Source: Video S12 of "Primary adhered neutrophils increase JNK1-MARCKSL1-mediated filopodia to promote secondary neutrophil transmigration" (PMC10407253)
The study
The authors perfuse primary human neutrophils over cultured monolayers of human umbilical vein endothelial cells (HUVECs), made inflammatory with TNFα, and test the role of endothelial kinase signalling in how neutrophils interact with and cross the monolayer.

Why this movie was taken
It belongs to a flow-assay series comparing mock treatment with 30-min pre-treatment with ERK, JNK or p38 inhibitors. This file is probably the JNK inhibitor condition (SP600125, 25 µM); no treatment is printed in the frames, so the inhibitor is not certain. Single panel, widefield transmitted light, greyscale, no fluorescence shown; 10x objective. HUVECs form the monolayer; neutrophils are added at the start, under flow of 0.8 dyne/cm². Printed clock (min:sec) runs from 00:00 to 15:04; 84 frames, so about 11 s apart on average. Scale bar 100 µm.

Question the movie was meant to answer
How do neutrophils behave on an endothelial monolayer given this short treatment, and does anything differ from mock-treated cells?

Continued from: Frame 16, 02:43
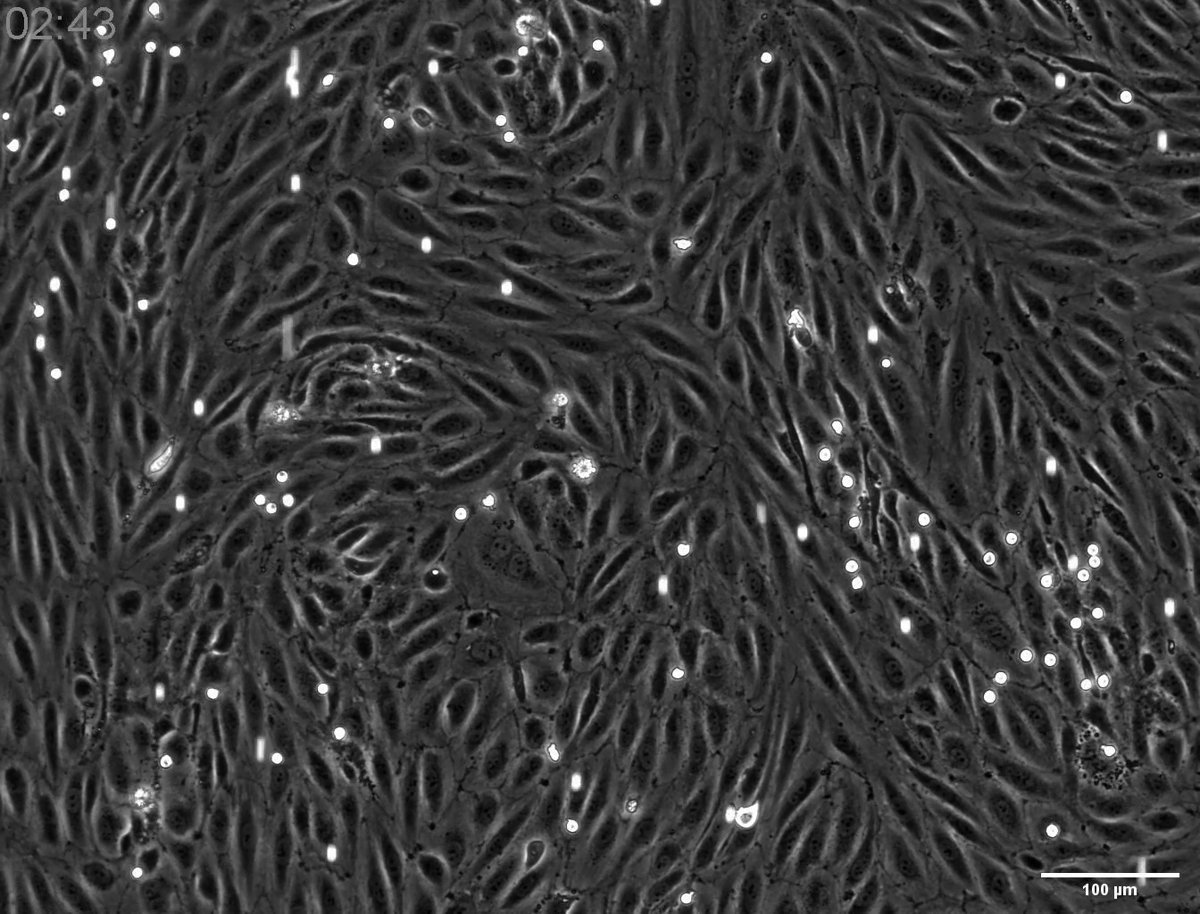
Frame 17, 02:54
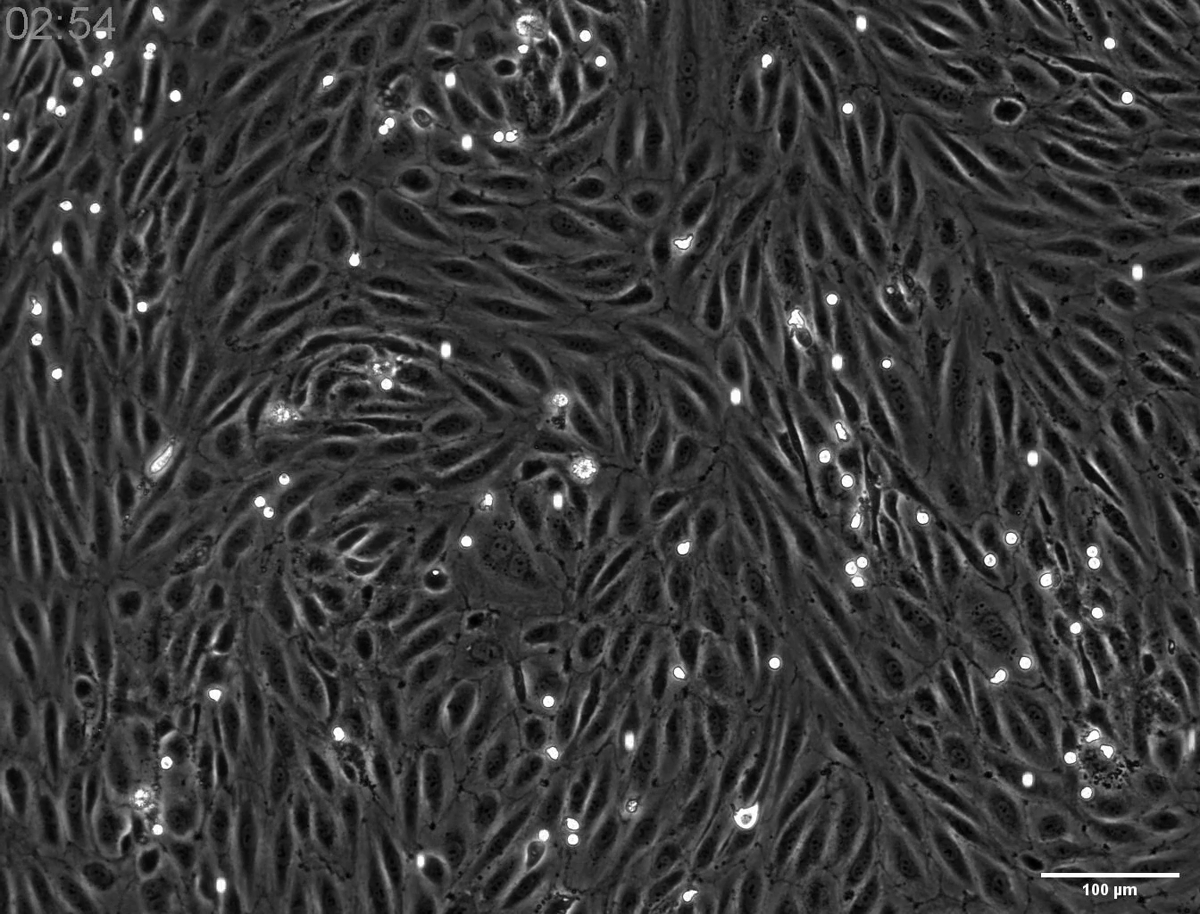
The longest-held neutrophils are now polarising, moving from simple arrest towards crawling. Beside the irregular endothelial cells, two that were nearly round 11 s ago are now about 12-13 µm long with uneven ends, yet their centres moved only about 1-4 µm. Further downstream, another has grown a tail-like lobe in place. Such quick elongation without travel fits actin pushing one end outward while β2 integrins hold the cell. All remain phase-bright and therefore probably on top of the endothelium, with none clearly crossing.

About 70 unblurred neutrophils now sit on the sheet, but weak contacts still fail. The quartet on ordinary endothelium lost one member while the others shifted only 1-4 µm, slower than their earlier creep. Two neighbours near the granular endothelial cell left, and newcomers now cluster about 35-50 µm downstream on and around it; some may be the same cells. One is already irregular, so shape change may follow capture quickly. The monolayer is unchanged.

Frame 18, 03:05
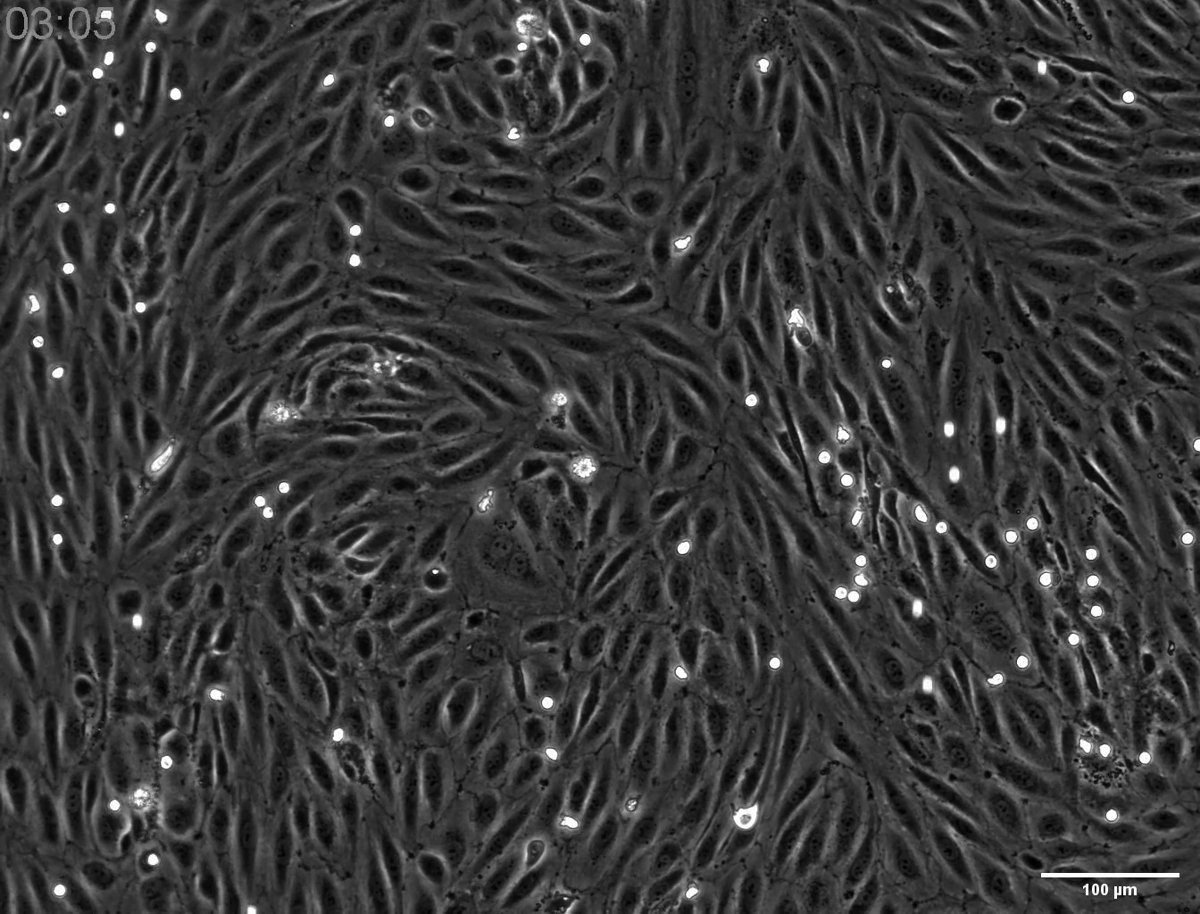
The endothelium's neutrophil load has levelled at about 70 cells, with captures roughly matching losses, while more of the held cells polarise. Beside the irregular endothelial cells, one that was nearly round has stretched to about 13-15 µm while its centre moved only about 3 µm, again fitting actin-driven extension against a β2-integrin anchor. The lobed neutrophil further downstream shifted 3-4 µm toward its lobe. This is the first hint of crawling, but one small step partly along the flow can't exclude drag.

Near the middle of the sheet, a compact bright neutrophil has become broader, mottled and less uniformly bright. It is probably flattening, though early crossing or damage could look similar.

Round cells remain the easiest to lose. Two left the edge of the granular endothelial cell, while the two irregular neutrophils on it probably stayed, one shifting about 9 µm. A touching pair also separated, with one cell probably sliding 13 µm downstream. None has clearly crossed. A second endothelial cell, at the upstream edge, is now also gathering dark vesicles, though the sheet stays closed.

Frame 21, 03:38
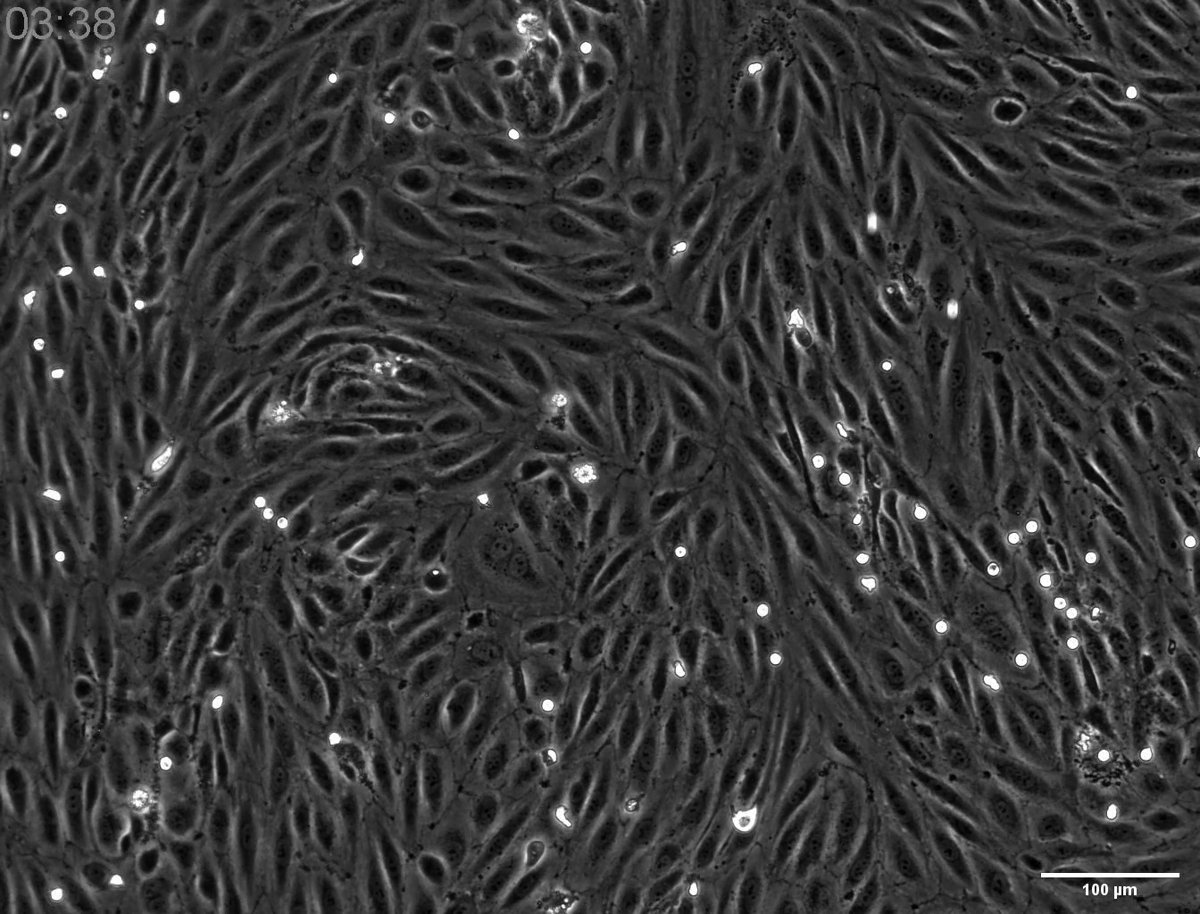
Several neutrophils are now spreading flat, and a few could be starting to cross. Beside the irregular endothelial cells, one stayed round and phase-bright until about 03:16, then broke into a small bright body with a dim, mottled surround. The irregular neutrophil on the granular endothelial cell and another far upstream also lost their even brightness. A thinning cell body bends light less, so this fits either flattening or part of the cell slipping under the sheet; none has clearly become dark throughout.

Flattening can reverse: the mid-sheet neutrophil I noted as broad and mottled is compact and bright again, making damage or committed crossing less likely there. An elongated cell also rounded up in place, so early polarity is unstable.

Numbers remain near 65-70, with fewer blurred cells passing, so recent supply may be lower. Arrest is still reversible: one neutrophil that barely moved until 03:16 probably let go and rolled downstream at 6-7 µm/s. The endothelium remains continuous.

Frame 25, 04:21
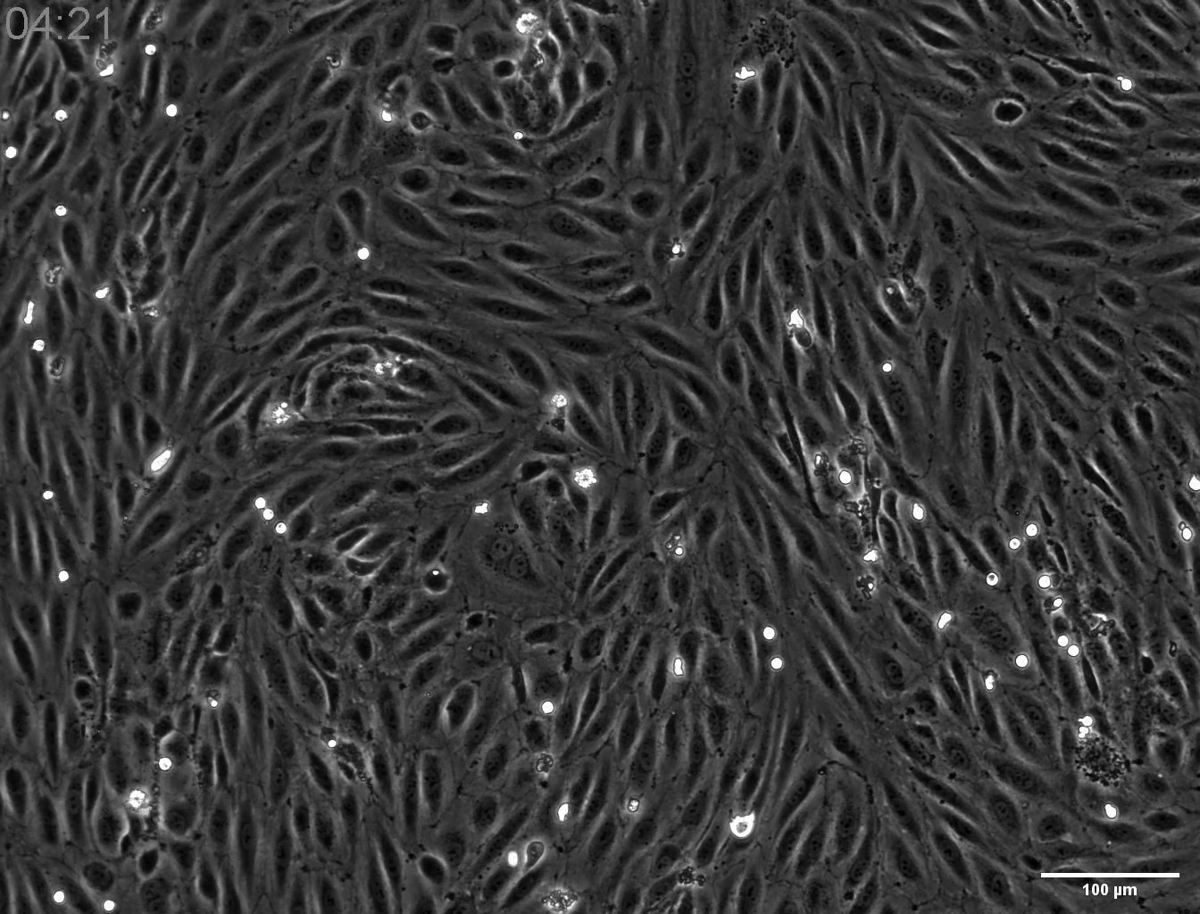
Transendothelial migration is now probably under way: about ten neutrophils have lost most of their phase-bright roundness and become low, mottled and darker. Beside the irregular endothelial cells, one was round at 03:48, showed a dark spot at 03:59, then dwindled to a small bright remnant beside a spreading dark body by 04:10-04:21. Two neighbours followed similar courses, as did cells elsewhere on ordinary endothelium.

A shrinking bright cap beside a growing dark part fits a neutrophil feeding its body through the sheet, probably at a junction, within about 30 s. Flattening on top could look similar, so continued dark movement would be better proof. The cell that broke up by 03:38 has stayed flat, which favours crossing there.

Compact bright neutrophils have fallen to about 50, partly by this conversion and partly by loss, as around the granular endothelial cell. Few blurred cells now pass, so replacement is limited. No endothelial gaps have opened; the treatment has not blocked progress this far.

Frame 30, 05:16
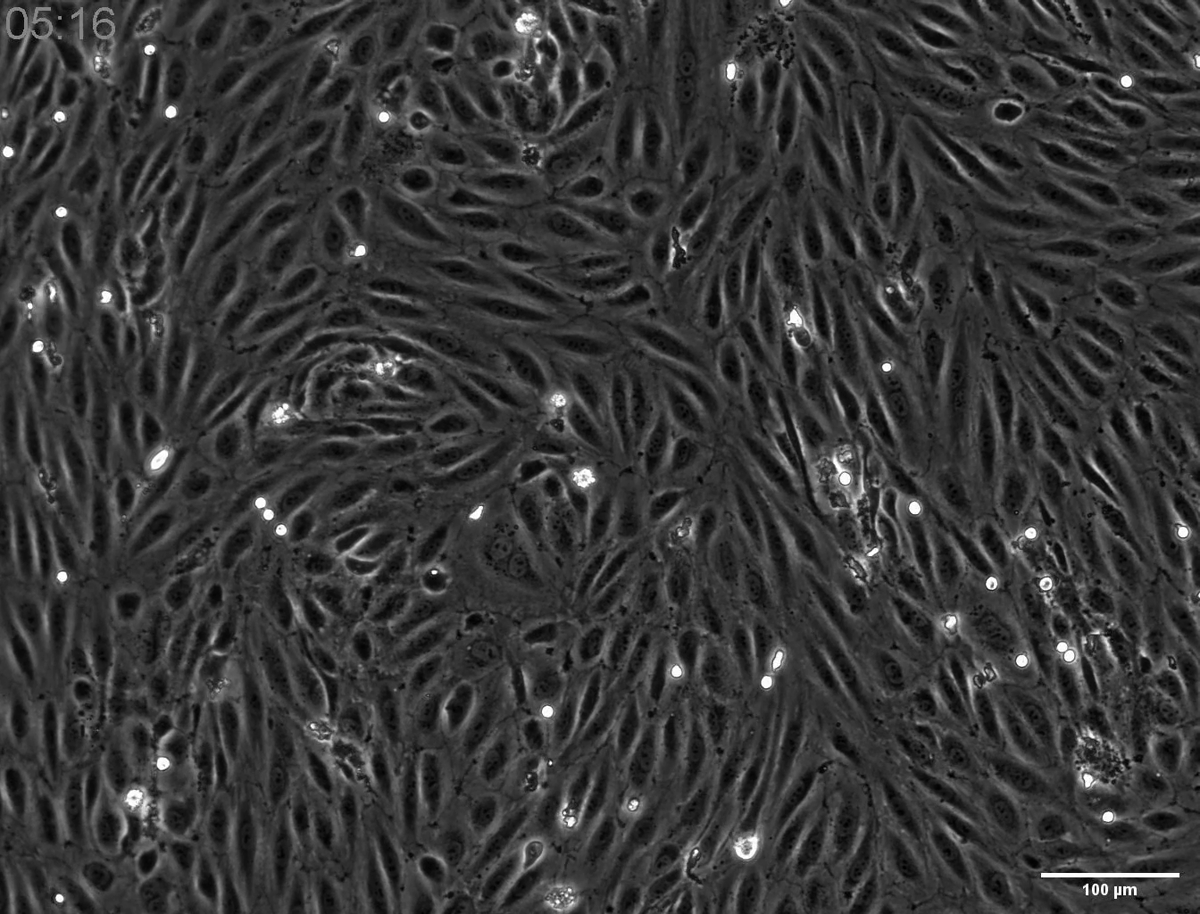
Neutrophils are now crossing in numbers and starting to migrate beneath the endothelium. One on ordinary endothelium changed from a bright, elongated cell to a bright cap beside a mottled body by 04:32. It was fully dark by 04:43 and stayed so while its lobes kept changing shape. That one-way loss of brightness fits transmigration better than brief flattening. Similar conversions, with no visible holes left behind, have reduced compact bright cells to roughly 35.

Beside the irregular endothelial cells, one already-dark neutrophil travelled about 15 µm in 55 s, apparently against flow. Drag cannot explain that, so it is probably crawling by actin-driven motility in the sheltered space below the sheet, though crawling flat on top isn't excluded.

The pace differs between cells. A nearby neutrophil began darkening only by 04:54 and still has a bright cap, two elongated ones rounded up, and a trio stayed round and fixed. Elsewhere an arrested cell probably let go, rolled about 36 µm and stopped beside its neighbour. The suspected JNK inhibition has clearly not abolished diapedesis.

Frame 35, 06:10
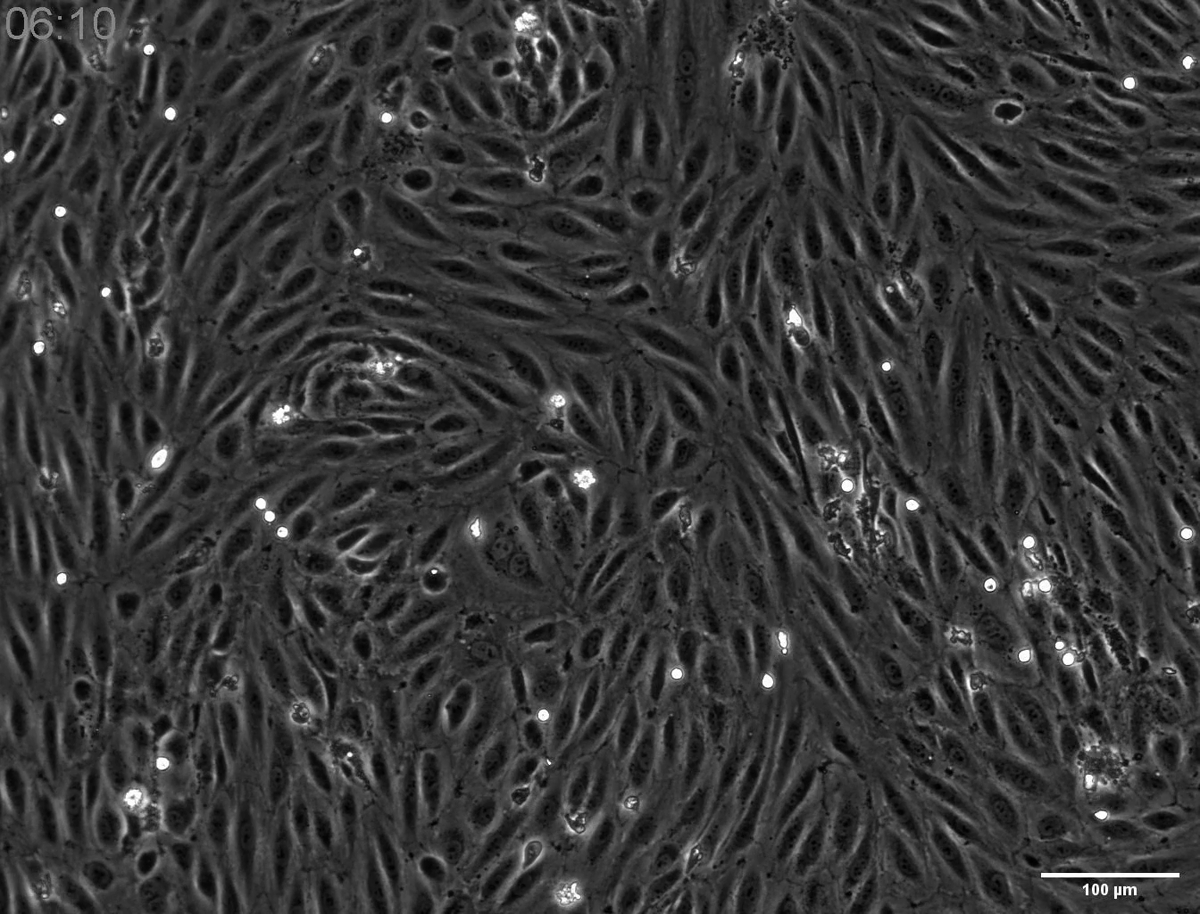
Neutrophils are still leaving the endothelial surface, and those already dark are migrating more. Near the irregular endothelial cells, one with a bright cap lost it within about 20 s, then moved roughly 10 µm as a dark, lobed body. Others on ordinary endothelium dimmed similarly, leaving about 30 compact bright cells. An earlier-darkened neutrophil elsewhere travelled about 17 µm, partly upstream, supporting crawling beneath the sheet.

Upstream travel alone does not prove crossing, which weakens that part of my earlier argument. One elongated, still bright neutrophil crept about 13 µm upstream while its round neighbour stayed put, so it was probably crawling on top through actin-driven motility and β2-integrin grip. Dimming can also reverse: a mid-sheet neutrophil flattened by 05:59 but was bright again at 06:10.

A large rounded cell, probably a dying endothelial cell, slid about 15 µm downstream and then detached. No hole is evident beneath it, so the barrier still looks intact.

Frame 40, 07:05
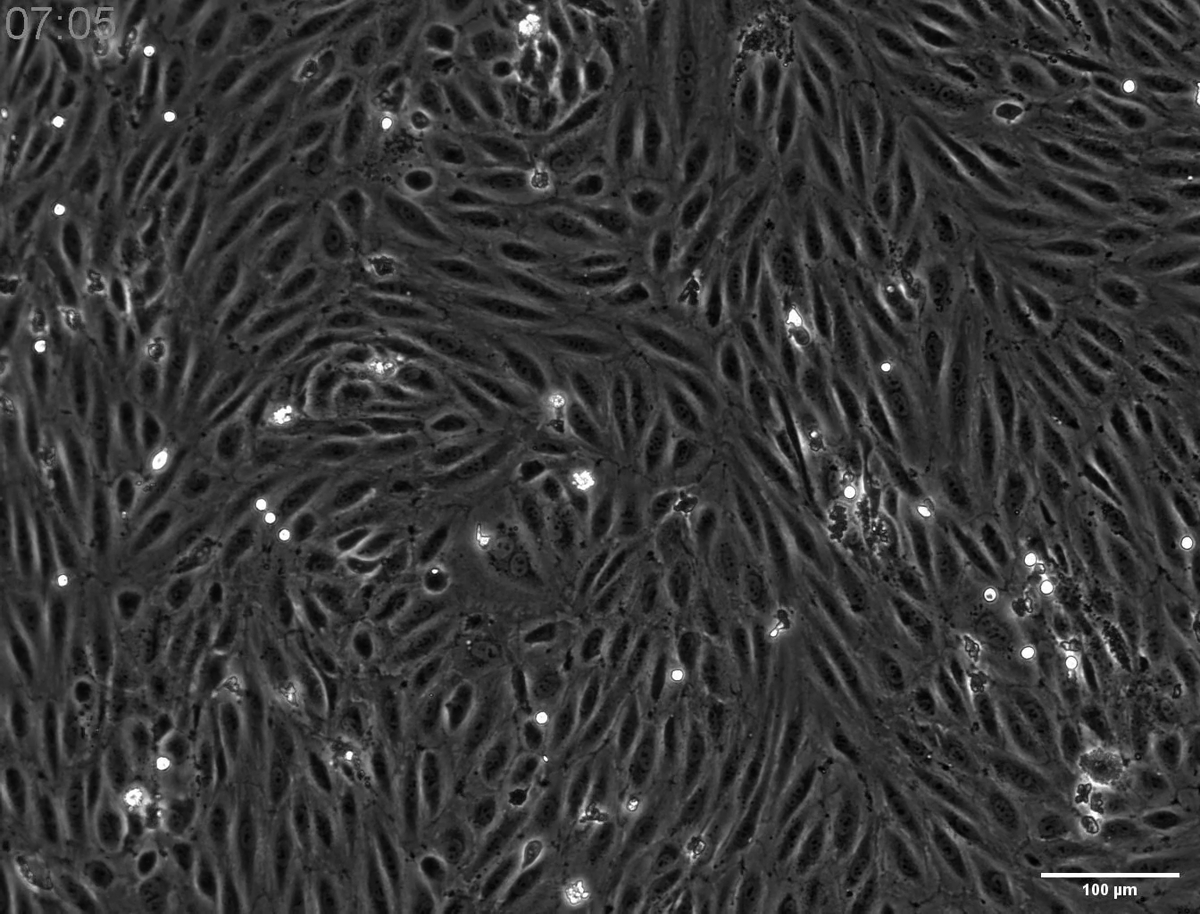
Crossing continues, and one neutrophil now links crawling on the endothelium to probable diapedesis. The bright cell that had been creeping upstream rounded briefly, lengthened again and kept advancing. By 07:05 most of it was a dark, lobed body with a small bright remnant trailing downstream. This order, dark front first, fits its leading end going under the sheet, probably after crawling had found a junction. Its round, non-polarised neighbour let go instead, slid about 65 µm downstream by 06:32 (near 6 µm/s) and was then gone.

Near the irregular endothelial cells, several neutrophils lost their bright caps and stayed dark while their lobes changed shape. The mid-sheet neutrophil, now beside a large endothelial cell, shrank to a bright sliver after about 06:43; this same cell has already flattened and recovered twice, so I would not call it crossing.

About 25 compact bright neutrophils remain. The trio is still round and fixed, so firm arrest alone does not ensure crossing. Dark cells keep migrating in different directions. The first granular endothelial cell is drawing in and turning paler, but no lasting gap is evident around it or behind the neutrophils.

